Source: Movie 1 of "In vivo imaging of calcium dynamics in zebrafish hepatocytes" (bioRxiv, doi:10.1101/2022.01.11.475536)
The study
The authors made a transgenic zebrafish line, Tg(fabp10a:GCaMP6s), that expresses a calcium sensor in hepatocytes, and use it to film calcium in the liver of living larvae in several physiological contexts.

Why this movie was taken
It is part of setting up the imaging method, comparing two drugs used to keep larvae still. Left panel: a larva immobilised in tubocurarine (4 mM), a neuromuscular blocker. Right panel: a larva anaesthetised in MS-222 (tricaine, 0.02%), which blocks sodium channels. The larvae are probably 5 days old, the age given for the matching quantification; the movie caption gives no age. Green is GCaMP6s in hepatocytes, brighter when cytoplasmic calcium rises. The left liver lobe is filmed, with the larva mounted in agarose. By the general methods, each frame is a confocal maximum projection of a stack about 90 µm deep (planes 6 µm apart). There are 20 frames, 45 s apart, with the clock running from 00:00 to 14:15 (mm:ss). Scale bar 50 µm.

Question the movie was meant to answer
How does calcium in hepatocytes behave over time under each drug, and does it differ between the two larvae?

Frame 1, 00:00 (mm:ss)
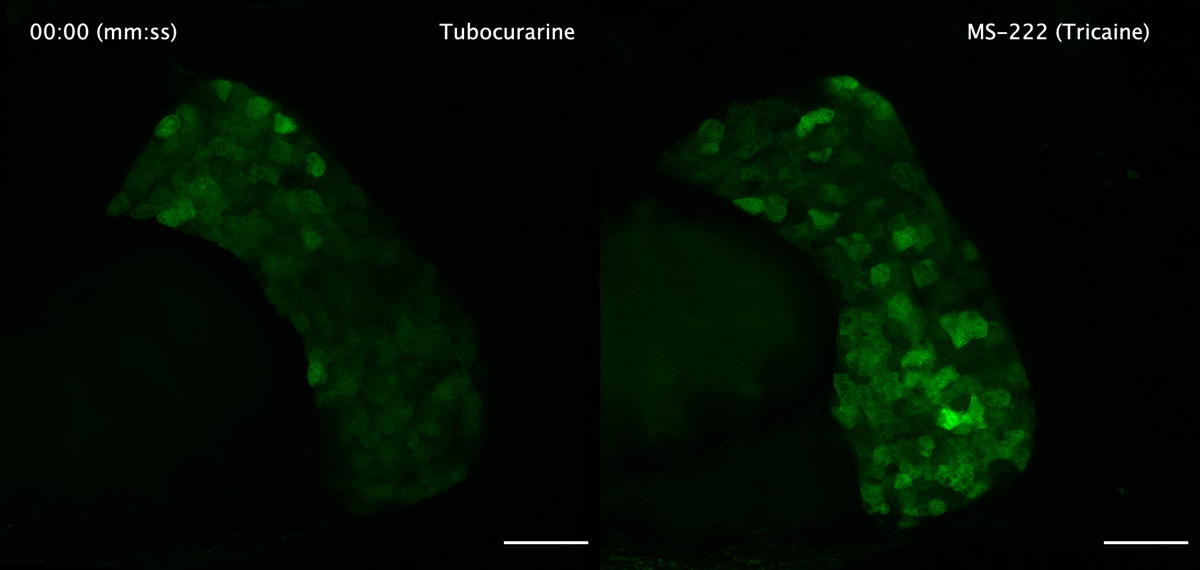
The left liver lobe of each larva is a curved mass of packed hepatocytes, its concave side wrapped around a rounded, faintly fluorescent body. That body's scalloped outline and internal fold lines suggest the lumen of the gut (intestinal bulb) rather than yolk, which in other work is exhausted by about 5 days (PMC5701920). From other work, hepatocytes keep cytosolic calcium low with pumps in the ER and plasma membrane. Hormones, ATP or noradrenaline acting through Gq receptors generate IP3, which opens ER stores and gives repetitive spikes that can spread through gap junctions; this calcium regulates glucose release and bile secretion. The comparison asks whether the way a larva is immobilised changes that activity: tubocurarine blocks nicotinic receptors at the muscle but leaves nerve firing largely possible, whereas MS-222 blocks sodium channels, mainly in neurons (PMC4121177). Any drug effect on hepatocytes could therefore be indirect, through nerves, hormones, circulation or oxygen supply.

At the start, the tubocurarine larva's hepatocytes are mostly dim, with scattered brighter single cells toward one end of the lobe and along its margins. The MS-222 larva has many more bright hepatocytes, singly and in clusters, densest toward the opposite end, which suggests higher calcium there. One frame cannot separate calcium from uneven GCaMP6s expression or differences in depth and mounting between two animals; cells that brighten and dim over time would point to calcium signalling.

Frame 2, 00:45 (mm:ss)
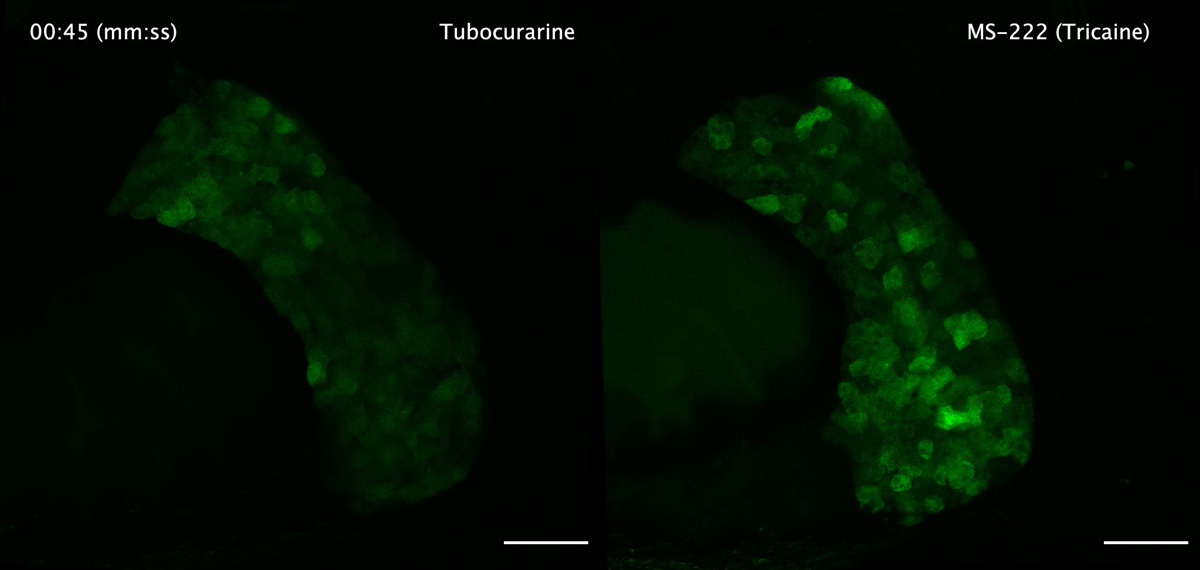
Hepatocytes along the margins at the brighter end of the tubocurarine lobe are probably clearing calcium after a rise that began before filming. A bright oval cell on the outer margin, the blunt end of the lobe, loses more than half its brightness in 45 s. Its neighbours and the cells at both corners of that margin dim with it, while a row of bright cells along the adjoining long margin, away from the gut, fades less. Pumping into the ER or out of the cell would give such declines. Most interior cells and a bright cell on the gut-side edge barely change, and the fading cells keep their outlines and positions to within about 1 µm, so a depth shift is a weaker explanation; re-brightening in place would strengthen the case for calcium.

The MS-222 hepatocytes show no spreading wave. The brightest pair and most of the bright single cells and clusters stay bright while their neighbours stay dim. This salt-and-pepper pattern reflects either calcium held high in particular cells or uneven GCaMP6s expression. One small hepatocyte appears near the lobe's narrow tip, but the tip draws in over the same 45 s, so this may be a cell moving into view rather than a calcium spike.

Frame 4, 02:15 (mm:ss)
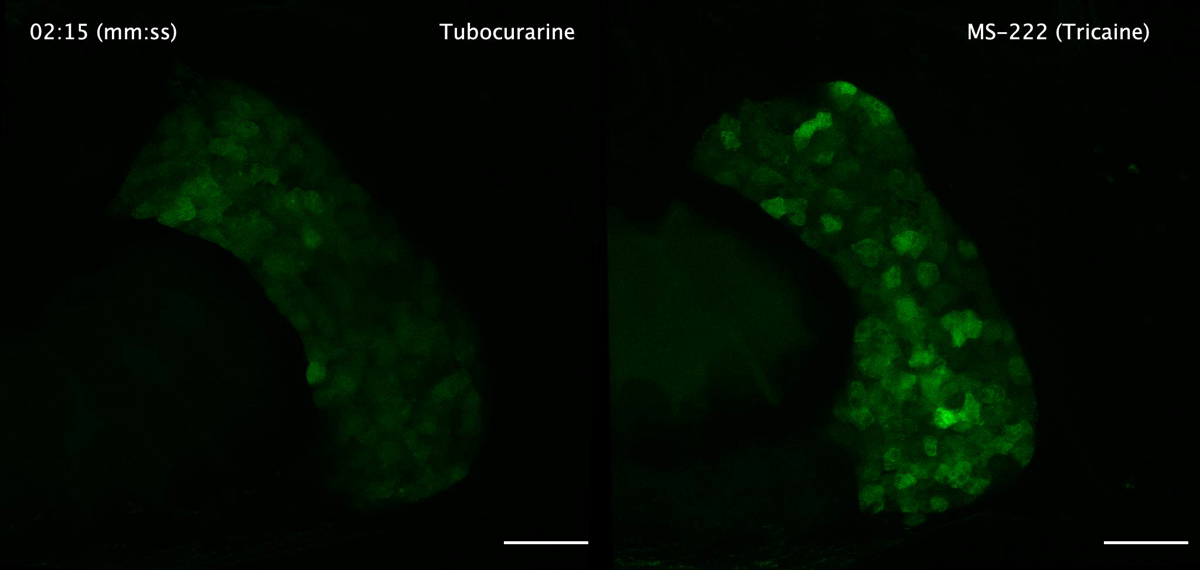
The margins of the tubocurarine lobe have returned to a low-calcium state. The oval cell is down to about a quarter of its starting brightness by 01:30 and stays there, and the long-margin cells, still partly bright at 00:45, have now faded too. The decline was therefore staggered, outer margin first. Interior cells hold their brightness and the gut-side cell slips by only about a sixth. The edge of the lobe stays where it was to within about 1 µm and the faint outlines of the dimmed cells can still be made out, so I favour pump-driven calcium clearance at the end of a local response over cells leaving the imaged depth.

Neither liver shows a new group spike or a spreading wave over these 90 s. In the MS-222 larva, the same hepatocytes and clusters stay bright among dim neighbours even as the lobe shifts and the brightest pair changes outline. The small cell that appeared near the narrow tip is gone again by 02:15, either a brief rise or movement. In other systems, hepatocyte spikes usually rise and fall within tens of seconds to a minute or so. Cells that stay bright for over two minutes therefore more probably carry more GCaMP6s or hold calcium at a raised level, although 45 s sampling could miss brief spikes or blur rapid ones into a steady glow.

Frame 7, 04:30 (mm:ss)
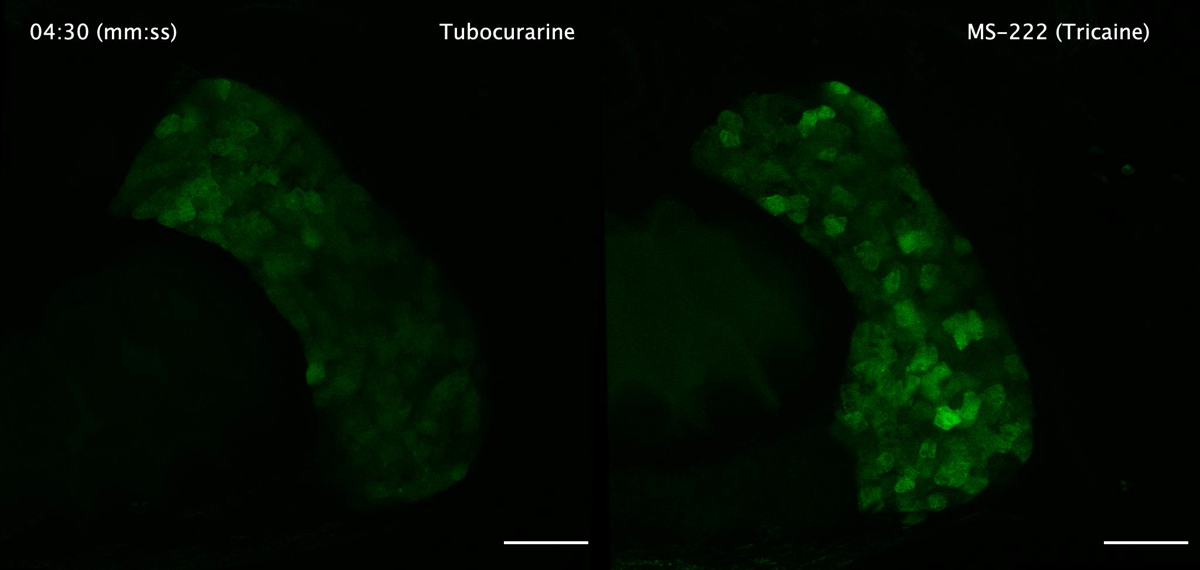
Hepatocytes on the outer margin of the tubocurarine lobe are raising calcium again, one or a few at a time. At 03:00 a single cell at the corner away from the gut brightens about threefold while the cells around it stay dim. The oval cell starts to rise at 03:45 and by 04:30 is about two and a half times brighter than at 03:00, with its neighbour and the margin toward that corner brightening modestly. These cells brighten in place, and a change limited to one cell at 03:00 is hard to produce by moving tissue, so small ER releases are the likelier cause. The calcium fall at the start was therefore reversible, and these cells may be in a slow, low-amplitude cycle. Interior cells stay steady and the gut-side cell changes only slightly.

The MS-222 hepatocytes again show no clear spike or wave. The same bright cells have now persisted for over four minutes while the lobe shifts back and forth, strengthening the case for stable GCaMP6s differences or sustained calcium over slow oscillation. Modest changes in outline and brightness, as in the paired cells near the narrow tip, fit that movement.

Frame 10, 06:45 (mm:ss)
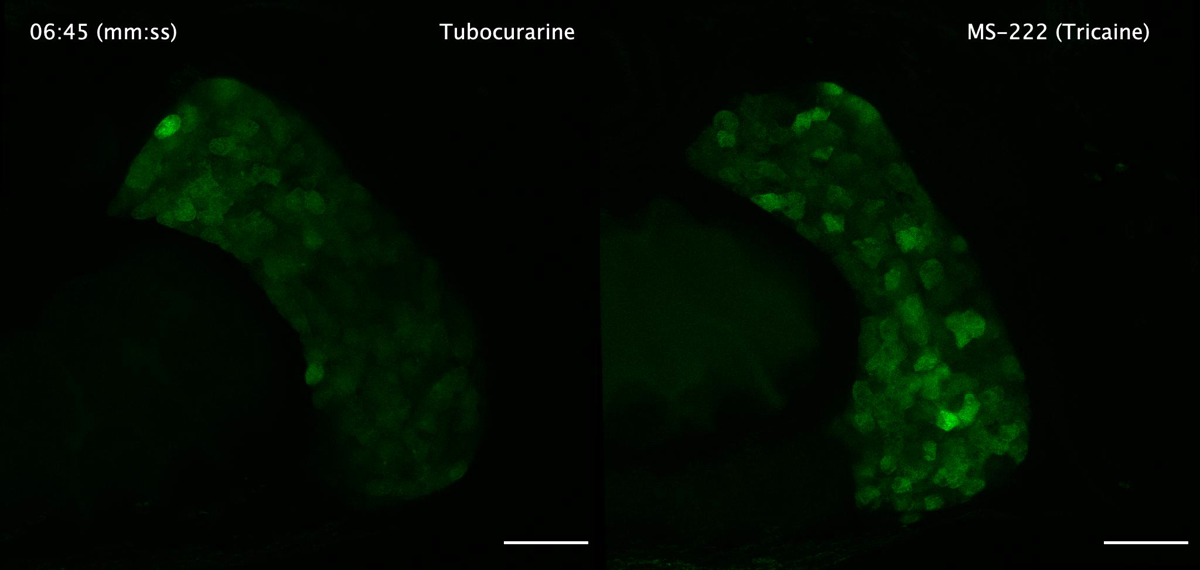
Calcium rises along the outer margin of the tubocurarine lobe, most strongly in the oval hepatocyte. This cell dims gradually until 06:00, then brightens more than threefold by 06:45 to become the brightest cell in the lobe. It now far exceeds its own level at 04:30, although its position and outline are much the same, and interior cells and the gut-side cell hold steady. Movement alone would not easily do that, so release from ER stores, perhaps through IP3, is more likely.

The oval cell is not alone: in the same frame a band of marginal hepatocytes on both sides of it, about 75 µm from near the gut-side corner to the far corner, brightens roughly 1.7- to 3-fold from a much dimmer start. That could be calcium or IP3 passing quickly through gap junctions from the oval cell, but a stimulus reaching the whole margin at once fits equally well; one frame cannot give an order. No wave enters the interior.

The MS-222 hepatocytes keep their mosaic pattern, with only small changes as the lobe shifts, and show no comparable spike.

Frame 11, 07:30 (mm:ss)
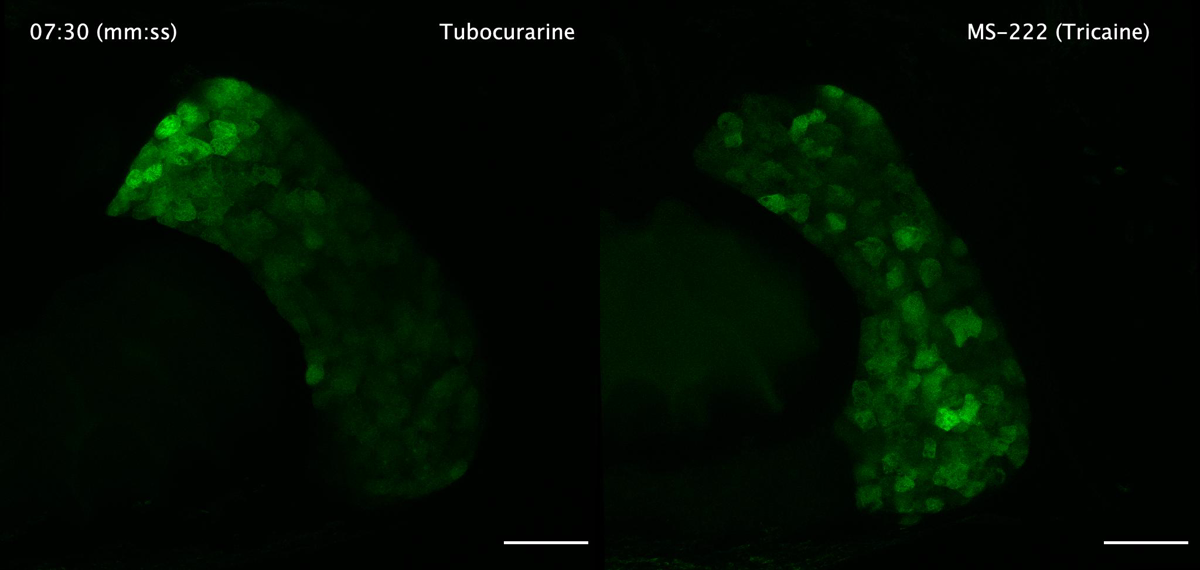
A group of hepatocytes at the outer end of the tubocurarine lobe has now raised cytosolic calcium together. After the modest rise along the margin at 06:45, the oval cell's neighbours and a pair nearer the gut-side corner brighten two- to threefold within 45 s, and several cells deeper in the lobe join. Interior cells brighten in place, and the gut-side cell and the rest of the lobe stay steady, so tissue movement cannot be the main cause.

The order suggests recruitment inward from the outer margin as a whole, with the oval cell its strongest early responder, rather than spread from that one cell. IP3 or calcium moving through gap junctions, or released ATP, could carry it inward. A local stimulus acting on cells of different sensitivity would also fit, and 45 s sampling misses any wavefront. The oval cell stays bright, through either sustained calcium or repeated spikes.

The MS-222 hepatocytes keep their mosaic, with no comparable group response. One dim cell at the margin of the wide end shows a bright rim for the first time in several minutes, possibly an isolated calcium rise, though its neighbours do not follow.

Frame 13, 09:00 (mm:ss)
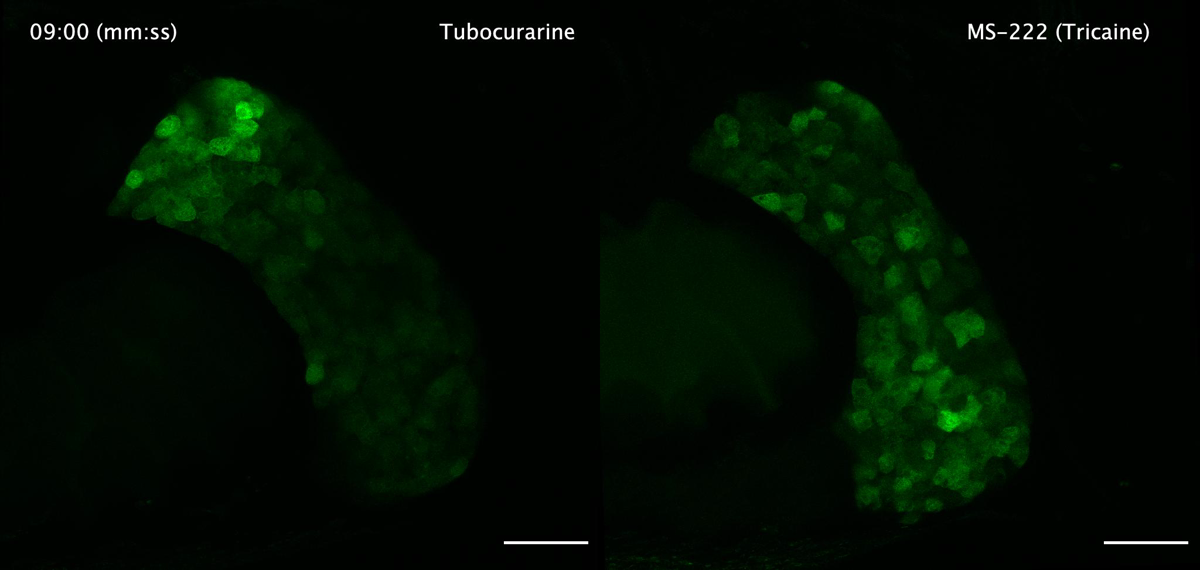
The calcium response in the tubocurarine liver spreads deeper at 08:15 and then partly falls along the margin. At 08:15, when the end of the lobe is at its brightest so far, cells deeper in and toward the long margin, only beginning to brighten at 07:30, light up fully. By 09:00 the oval cell's neighbour, one of the corner pair and several interior cells first bright at 07:30 have dimmed sharply, and the oval cell and the other corner cell have dropped by about a third, while most of the newer group stays bright, led by a hepatocyte just inside the far corner, the tip cell. This staggered rise and fall supports inward recruitment.

The newly lit cells lie about 45–55 µm from the oval cell and brighten within roughly 90 s of its rise. At this sampling that gives only a minimum speed, so it cannot separate slow cell-to-cell relay from cells responding with different delays to a local signal. Dimming cells are probably pumping calcium into the ER or out of the cell. The response stops short of the long margin: cells there that were bright at the start stay dim, perhaps through weak coupling or lower sensitivity.

The MS-222 mosaic persists without a spreading response; the bright rim in one marginal cell fades by 09:00.

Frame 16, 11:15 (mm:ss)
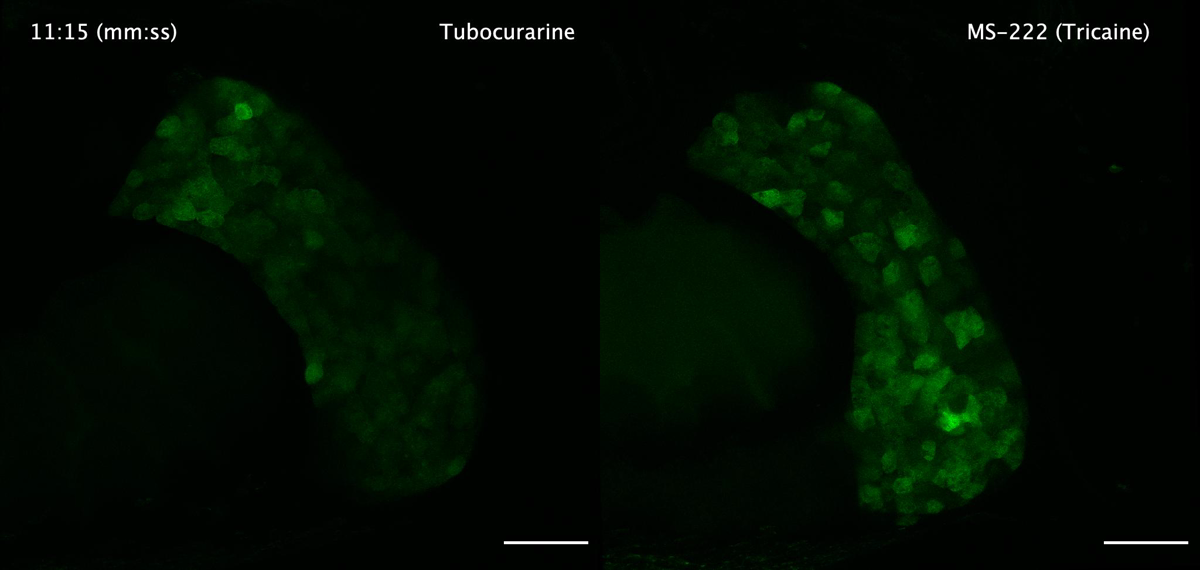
Hepatocytes at the end of the tubocurarine lobe fire again together at 09:45, about 90 s after their 08:15 peak, and then recover. At 09:45 the oval cell, its dimmed neighbours and the interior cells that had fallen at 09:00 all brighten, and the tip cell reaches its highest level, while the pair near the gut-side corner does not rise clearly. By 10:30 the margin and the tip cell are falling, but some interior and gut-facing hepatocytes reach their peak. Re-firing in the same cells, later in the interior than at the margin, suggests repeated ER release, probably driven by lasting IP3 production, rather than one passing wave.

Between 10:30 and 11:15 most of these hepatocytes dim together, including the oval cell, bright since 06:45, and the end of the lobe returns to about its overall brightness before the response. The tip cell stays fairly bright and one gut-facing cell brightens slightly. Because the gut-side cell and the rest of the lobe hold steady, bleaching or a whole-tissue shift is unlikely. A fading local stimulus, with pumps clearing calcium, would explain the shared fall.

The MS-222 hepatocytes keep their mosaic, without a comparable flare or decline.

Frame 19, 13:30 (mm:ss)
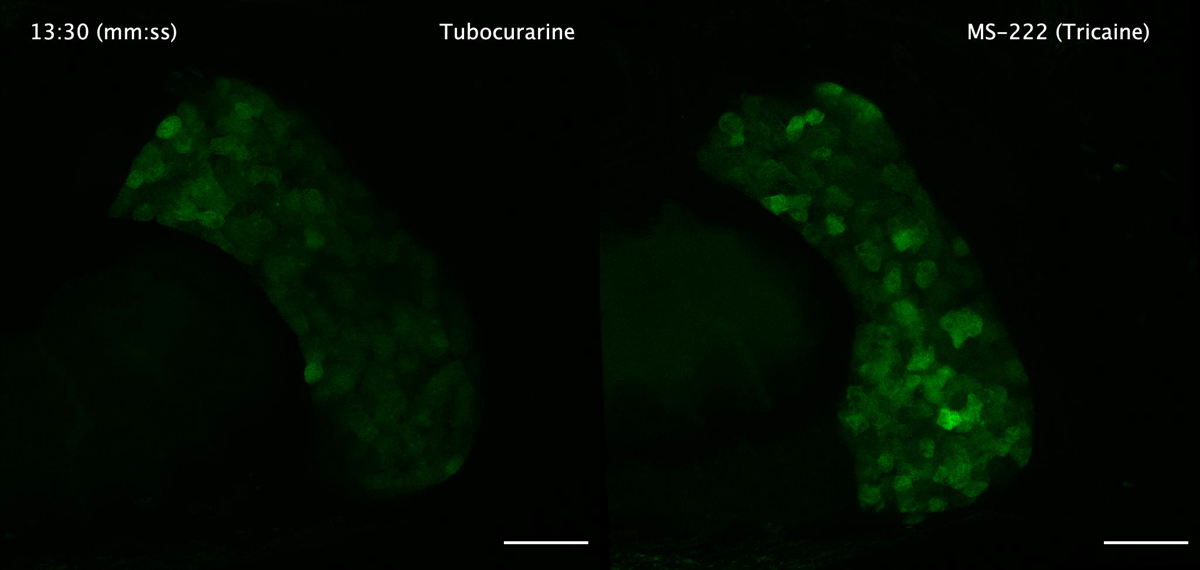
The outer margin of the tubocurarine lobe fires again at 12:00, on a smaller scale. The oval cell, its two closest neighbours, the pair near the gut-side corner and the margin between them brighten together, while most interior cells stay near their reduced level and the gut-side cell holds steady. By 12:45 the neighbours and the corner cells have dimmed and the oval cell has fallen by about a quarter. At 13:30 the oval cell rises again by roughly a fifth, and the corner pair and adjoining margin rise in about the same proportion, while its two closest neighbours do not. The tip cell fades throughout.

Repeated rises in the same cells suggest cycles of ER release and pump-driven refilling. Marginal cells are probably more sensitive, or nearer the stimulus, and IP3 may now be too low to recruit the interior. Partly refilled stores could also limit spread; 45 s sampling cannot give a true period.

The MS-222 mosaic persists. The pair near the narrow tip brightens modestly, but it changes outline as the lobe shifts back and forth, so this is not clearly a spike.

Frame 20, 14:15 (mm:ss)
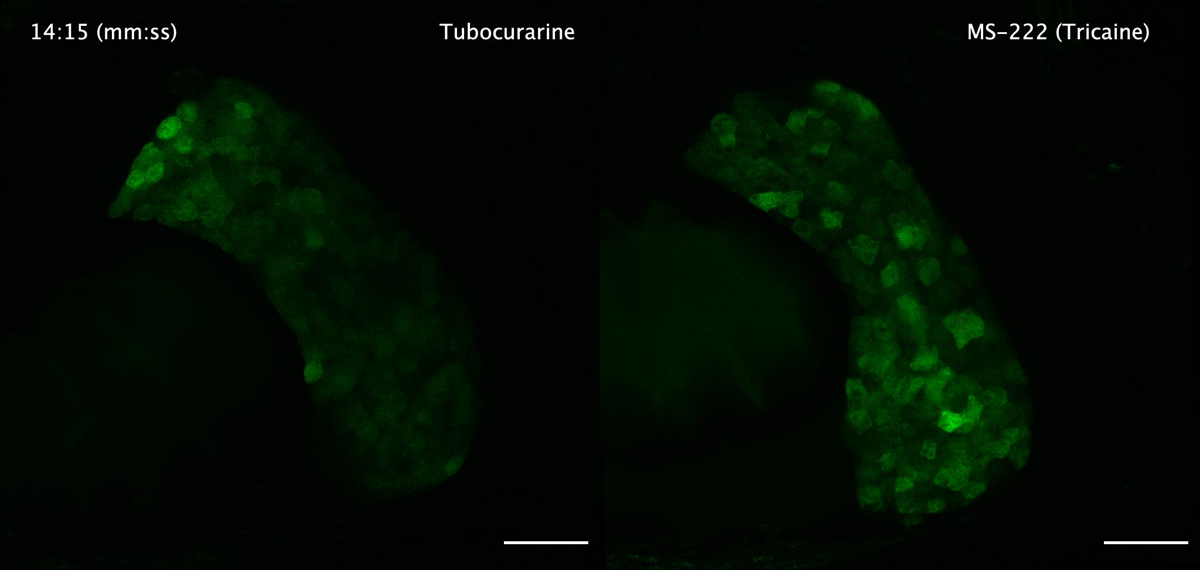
The hepatocytes along the outer margin of the tubocurarine lobe fire together again as the movie ends. The oval cell and the corner pair, already rising slightly at 13:30, brighten further, the corner pair most sharply, and the oval cell's closest neighbours now join. The tip cell also recovers somewhat, ending its fade. Most interior cells barely change, one gut-facing cell dims and the gut-side cell holds steady, which argues against a whole-tissue shift. About two minutes after the 12:00 rise, the margin can evidently still release calcium, so a local stimulus or IP3 production probably persists. The oval cell and corner pair start together this time, which again fits a shared marginal signal as well as spread from one cell.

In the MS-222 larva, the pair near the narrow tip dims again as the lobe shifts, so its earlier rise was probably movement.

Overall, the tubocurarine liver shows local, repeated calcium activity, whereas the MS-222 liver keeps a brighter, mostly stable mosaic. Quiet parts of both livers dim by about a fifth over the movie, as gradual bleaching would do. With one larva each and unknown GCaMP6s levels, this cannot establish a drug effect or a higher calcium baseline.

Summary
Hepatocytes hold cytosolic calcium low by pumping it into the ER and out of the cell. In other work, IP3 opens ER stores, and gap junctions or released ATP can pass the signal between cells.

In the tubocurarine larva, bright cells on the margins at one end of the lobe fade by 01:30 without moving more than about 1 µm, probably the end of an earlier calcium response. Single marginal cells rise again from 03:00 to 04:30. By 06:45 the whole outer margin brightens, an oval cell most strongly; interior cells join by 07:30, and most of that end is active at 08:15. The margin falls at 09:00 and fires again at 09:45, the activity has mostly subsided by 11:15, and smaller marginal rises follow at 12:00 and 13:30–14:15. Staggered, repeated rises in the same cells fit ER release and refilling under a lasting local stimulus, while most of the lobe stays quiet.

In the MS-222 larva, many scattered hepatocytes stay bright throughout. After following the moving lobe, a typical bright cell varies by only about 5% around a slow shared decline, against more than 50% for typical cells at the active end of the other liver. One or two isolated cells appear and vanish, but nothing spreads.

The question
The movie answers this partly. The two larvae clearly behave differently: hepatocytes under tubocurarine are mostly dim, with local, repeated calcium rises (compare 02:15, 06:45, 08:15, 09:45, 11:15 and 14:15). Under MS-222, more cells are bright from 00:00 to 14:15, and mostly the same ones, without a group response. That could mean sustained high calcium, but stronger or uneven GCaMP6s expression would look similar. In Movie 2 of the same study, a 5-day-old larva, a comparable mosaic persists between waves that involve most of the lobe, so a mosaic does not by itself indicate MS-222. The legend of the study's Figure S1 reports significantly fewer oscillations under MS-222, which agrees in direction. With one larva per drug, no untreated larva and 45 s sampling, this movie alone cannot show that the drugs cause the difference, compare resting calcium, or exclude brief spikes.

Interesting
1. Activity starts at the outer margin and moves inward. The oval hepatocyte responds most strongly at 06:45, but the margin on both sides, about 75 µm in all, rises in the same frame, and at 13:30 it rises alongside the corner pair. I am confident that the margin leads the interior, but not that one cell initiates. Faster imaging, ablating the oval cell, and blocking gap junctions or ATP receptors would test this.

2. Activity stays at one end of the lobe and stops short of its long margin. Local nerve or vascular input, regional receptor differences, or pressure from mounting could explain this. The confinement is clear, but its cause is a guess. Filming remounted larvae, labelling nerves and vessels, and applying noradrenaline or ATP to the whole liver would help.

3. The MS-222 mosaic lasts over 14 minutes. Neighbouring hepatocytes may hold different calcium levels despite possible coupling, or simply carry different amounts of sensor. I cannot separate these. A calcium-insensitive reference protein in the same cells, and switching drugs in the same larva, would distinguish them.

